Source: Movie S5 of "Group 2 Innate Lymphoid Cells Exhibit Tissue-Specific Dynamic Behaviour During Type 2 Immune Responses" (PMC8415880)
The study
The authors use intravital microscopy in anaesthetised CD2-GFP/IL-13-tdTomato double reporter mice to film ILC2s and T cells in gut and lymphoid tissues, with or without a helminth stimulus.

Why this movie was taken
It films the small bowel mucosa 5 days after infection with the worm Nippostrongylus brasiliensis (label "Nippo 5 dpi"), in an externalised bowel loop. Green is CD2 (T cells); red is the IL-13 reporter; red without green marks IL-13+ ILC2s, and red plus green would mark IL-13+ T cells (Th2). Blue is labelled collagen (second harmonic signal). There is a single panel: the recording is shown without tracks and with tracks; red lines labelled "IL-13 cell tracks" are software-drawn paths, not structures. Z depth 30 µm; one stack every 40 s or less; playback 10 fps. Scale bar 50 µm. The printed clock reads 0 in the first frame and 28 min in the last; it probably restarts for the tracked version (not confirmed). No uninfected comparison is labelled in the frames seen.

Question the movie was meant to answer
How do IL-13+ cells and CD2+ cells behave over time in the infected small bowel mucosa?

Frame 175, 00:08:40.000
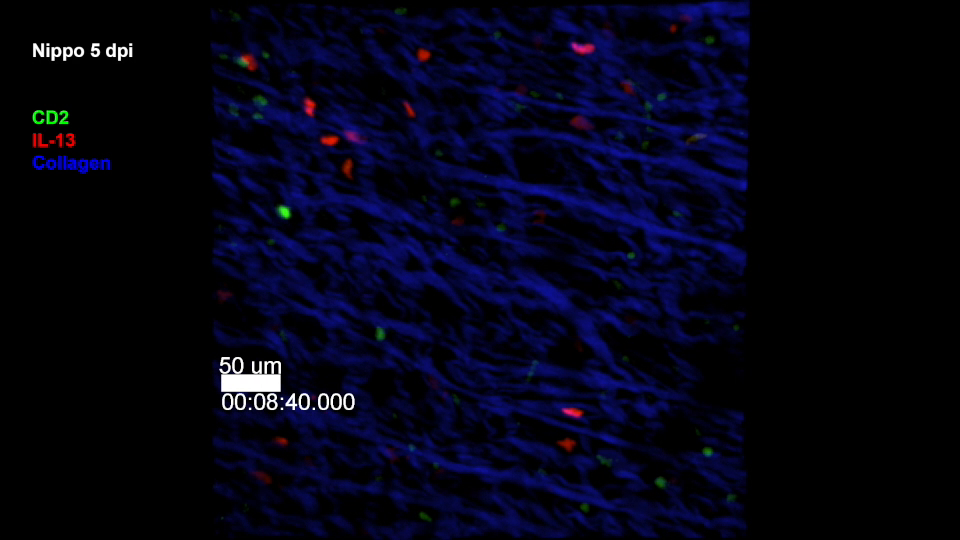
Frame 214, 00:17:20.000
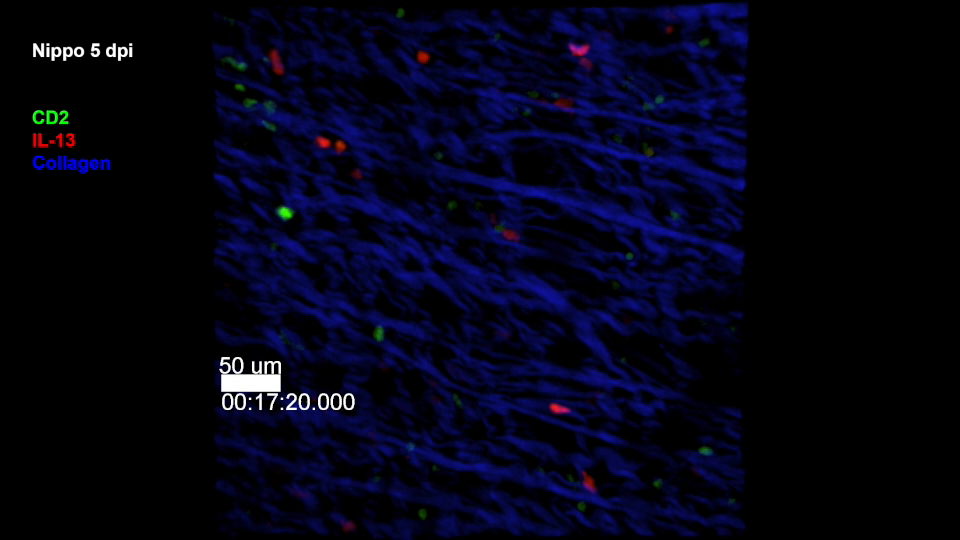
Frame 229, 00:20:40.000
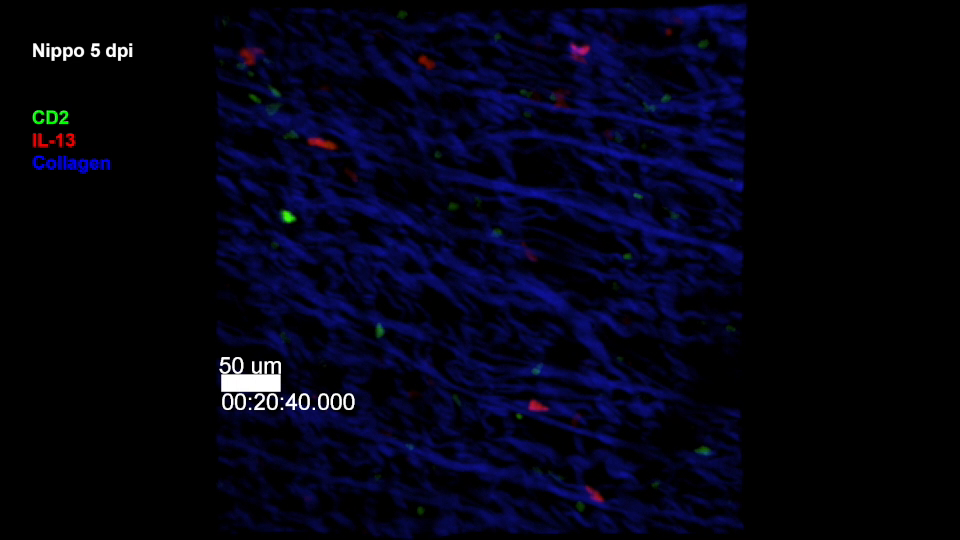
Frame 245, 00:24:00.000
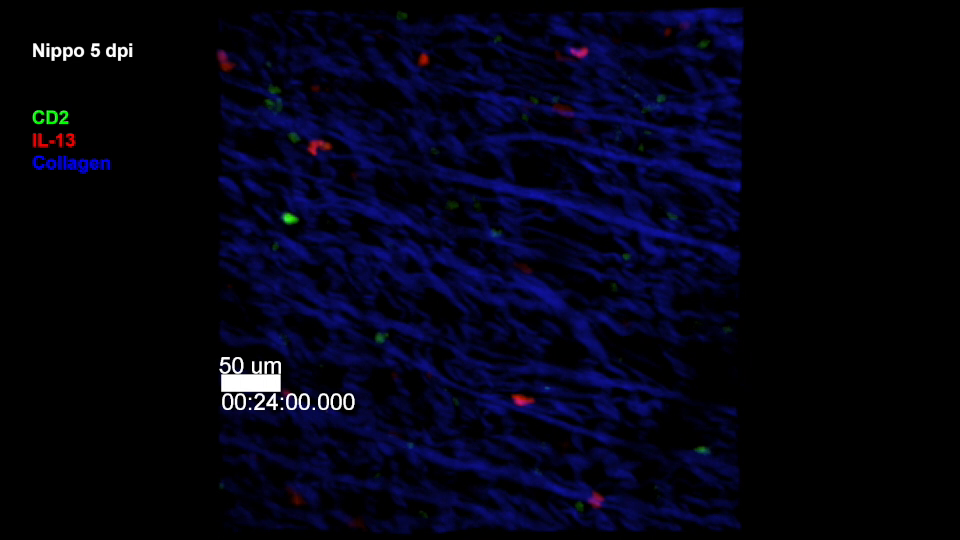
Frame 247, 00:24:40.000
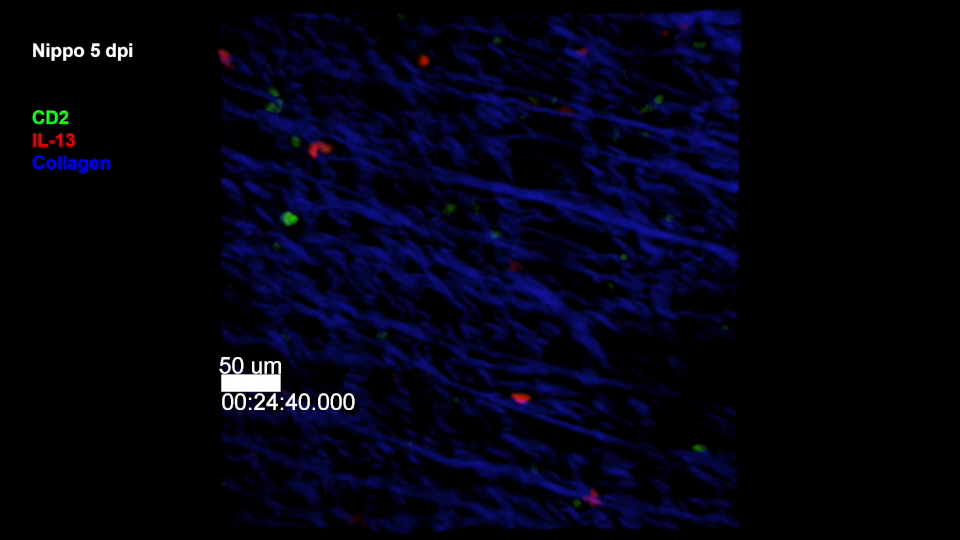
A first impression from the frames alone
An ILC2 passes a row of fixed T cells, then slows, turns and lingers at one of them, which a second IL-13+ cell also visits. Seen: the ILC2's path first runs within about one cell diameter of two or three CD2+ cells that hold nearly the same arrangement all movie. At about 13-14 min it reaches the last one and turns steeply across the collagen. It creeps at about 3 µm/min while the signals touch, then slides away faster after about 18 min 40 s. A second faint IL-13+ cell overlaps the same T cell in this period. Established: ILC2s can present antigen to T cells and receive help from them. Inference: one T cell, or the spot it occupies, may act as a stopping point visited in turn. A matrix opening or overlap in depth could give the same sequence, and the ILC2 also pauses well away from this cell.

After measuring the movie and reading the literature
Two immune cells cross at one still T cell
In worm-infected mouse gut, one IL-13-making innate cell passed two parked T cells, crossed a third and slowed beside it for about three minutes, while a fainter similar cell seemed to reach the same spot from the other side; but only 3 of 24 pauses by such cells in this movie were near a parked T cell, so nothing shows that the T cell stops them.

First, what could not be shown. The movie is a flattened 30 µm volume, so true contact cannot be tested, and there is no T-cell-free or MHC class II-deficient control. The one test that could be run, whether ILC2s slow or pause more near T cells, came out against: 3 of 24 pauses lay within 12 µm of a stationary CD2+ spot, and 4 of 8 tracks were slower near one.

The sequence itself is there, once. Three CD2+ cells in the centre barely move for 28 minutes. One IL-13+ ILC2 passes the first two at 11-12 µm, approaches at about 10 µm/min, stops advancing 7-14 µm from the third, turns steeply, passes over it in projection at 15:20, creeps at 3.2 µm/min from 16:00 to 18:40, then leaves at 8.3 µm/min. Two details change: it crosses the T cell at 10-11 µm/min, so the slow spell follows the crossing, and the turn begins before overlap.

A second visitor is likely but not proven. A faint red cell closes from 53 to 16 µm over eleven minutes, merges with the brighter one, and an equally faint body emerges on the far side. A trailing piece of the first ILC2 would look alike.

The same ILC2 pauses three times, once at this T cell. The others are as slow or nearly so: 2.7 µm/min, 16-18 µm from any CD2+ signal, and 4.1 µm/min, 31-34 µm from any. Across 21 motile tracks and 33 stationary CD2+ spots, ILC2s were no slower near T cells (p = 0.73). Against my reading, one of the 8 tracks slowed strongly near a CD2+ spot (1.1 against 6.6 µm/min), and ILC2s spent more time near these spots than shifted maps predict (p = 0.022), possibly because both cluster in one corner. Eight tracks would miss a modest effect. Collagen at the stop is unremarkable.

Movie S6, same tissue and day, has one example of several IL-13+ cells around one stationary CD2+ body, but it was author-chosen and the body may be several cells. Baseline lymphoid movies show no clear sequential visits.

Figure 5D already plots this track and the confined T-cell tracks beside it, and the paper reports contacts averaging 8.5 minutes. Pausing of skin ILC2s at mast cells is described (PMC10931169). What is left as new is possible turn-taking at one T cell, resting on one ambiguous event. Ordinary stop-and-go movement with a brief encounter is the best reading, about 70%.

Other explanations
1. The focal T cell is a true stopping point, about 15%. For: turn and slow spell beside it; a probable second IL-13+ cell within about 3 min; Movie S6 gathering; one other ILC2 of 8 clearly slower near a CD2+ spot. Against: crossing at 10-11 µm/min, turn before overlap, 21 of 24 pauses away from stationary CD2+ spots, 4 of 8 tracks faster near.
2. The spot channels cells (matrix gap, vessel, nerve), about 10%. For: paths reach it from opposite sides. Against: collagen at the contact is at the 60th and at the linger point the 55th local percentile; the track does not lie in emptier matrix than shifted copies (0.21). Vessels, nerves and stroma are unlabelled, so not excluded.
3. Overlap in depth with no contact, about 5% as a separate cause; not testable here. The main cell's red peak rises from 55 to 127 at 12:00-13:20, which may mean a change in depth.
4. The two IL-13+ cells interact with each other: they meet and separate there. No evidence of mutual arrest; not separable from 1.

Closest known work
Nearest: PMC8415880 (source, opened). Same movie; reports ILC2-T cell contacts and their durations. Left over: the possible turn-taking of two IL-13+ cells at one T cell, from one ambiguous event.
PMC10931169 (review, opened at passages): describes Roediger et al., skin ILC2s moving in bursts with long pauses that appear to come from mast-cell interaction; same behaviour, different partner and tissue. The original was not found in the open set.
PMC4148706 (opened at one passage; abstract): MHCII+ ILC2s and CD4 T cells exchange signals that promote N. brasiliensis expulsion; same partners and worm; no live imaging in what I read.
PMC9477741 (opened at passages): gut ILC3 intravital imaging; transferred T cells reduce ILC3 exploration; same organ, different ILC, population level.
PMC8060991 (review, opened at passages): ILC2 niches and partners, including mast cells in skin; no sequential visiting of a T cell in the passages read.

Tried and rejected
Slowing near T cells across the field: when bleed-through spots were kept the median speed was 2.0 near against 4.2 far (p = 0.10); with them removed it was 5.0 against 3.8 (p = 0.73). An earlier step-by-step comparison over 35 tracks, many of them stationary or bleed-through, gave a weak rise of speed with distance (Spearman 0.15); not trusted for that reason.
Pause count: 3 of 24 within 12 µm; per-track comparison 4 of 8 slower near.
Sites visited by two or more ILC2s: within 8 µm 2 of 33 against a shifted range of 0-1.3; within 12 µm 2 of 33 against 0-3. Both are neighbouring spots in the crowded top-left corner, not the focal cell. At 8 µm, 11 of 33 spots were visited at least once against 1-9 by chance; at 12 µm, 13 against 2-11, which favours co-location of the two cell types but not stopping. The tracker undercounts faint visitors.
Collagen channel under the track: not significant.
Automatic contact counts in Movie S6 are unreliable because red merges with the CD2+ body; only the visual reading is used.
One script gave no output and was rerun.

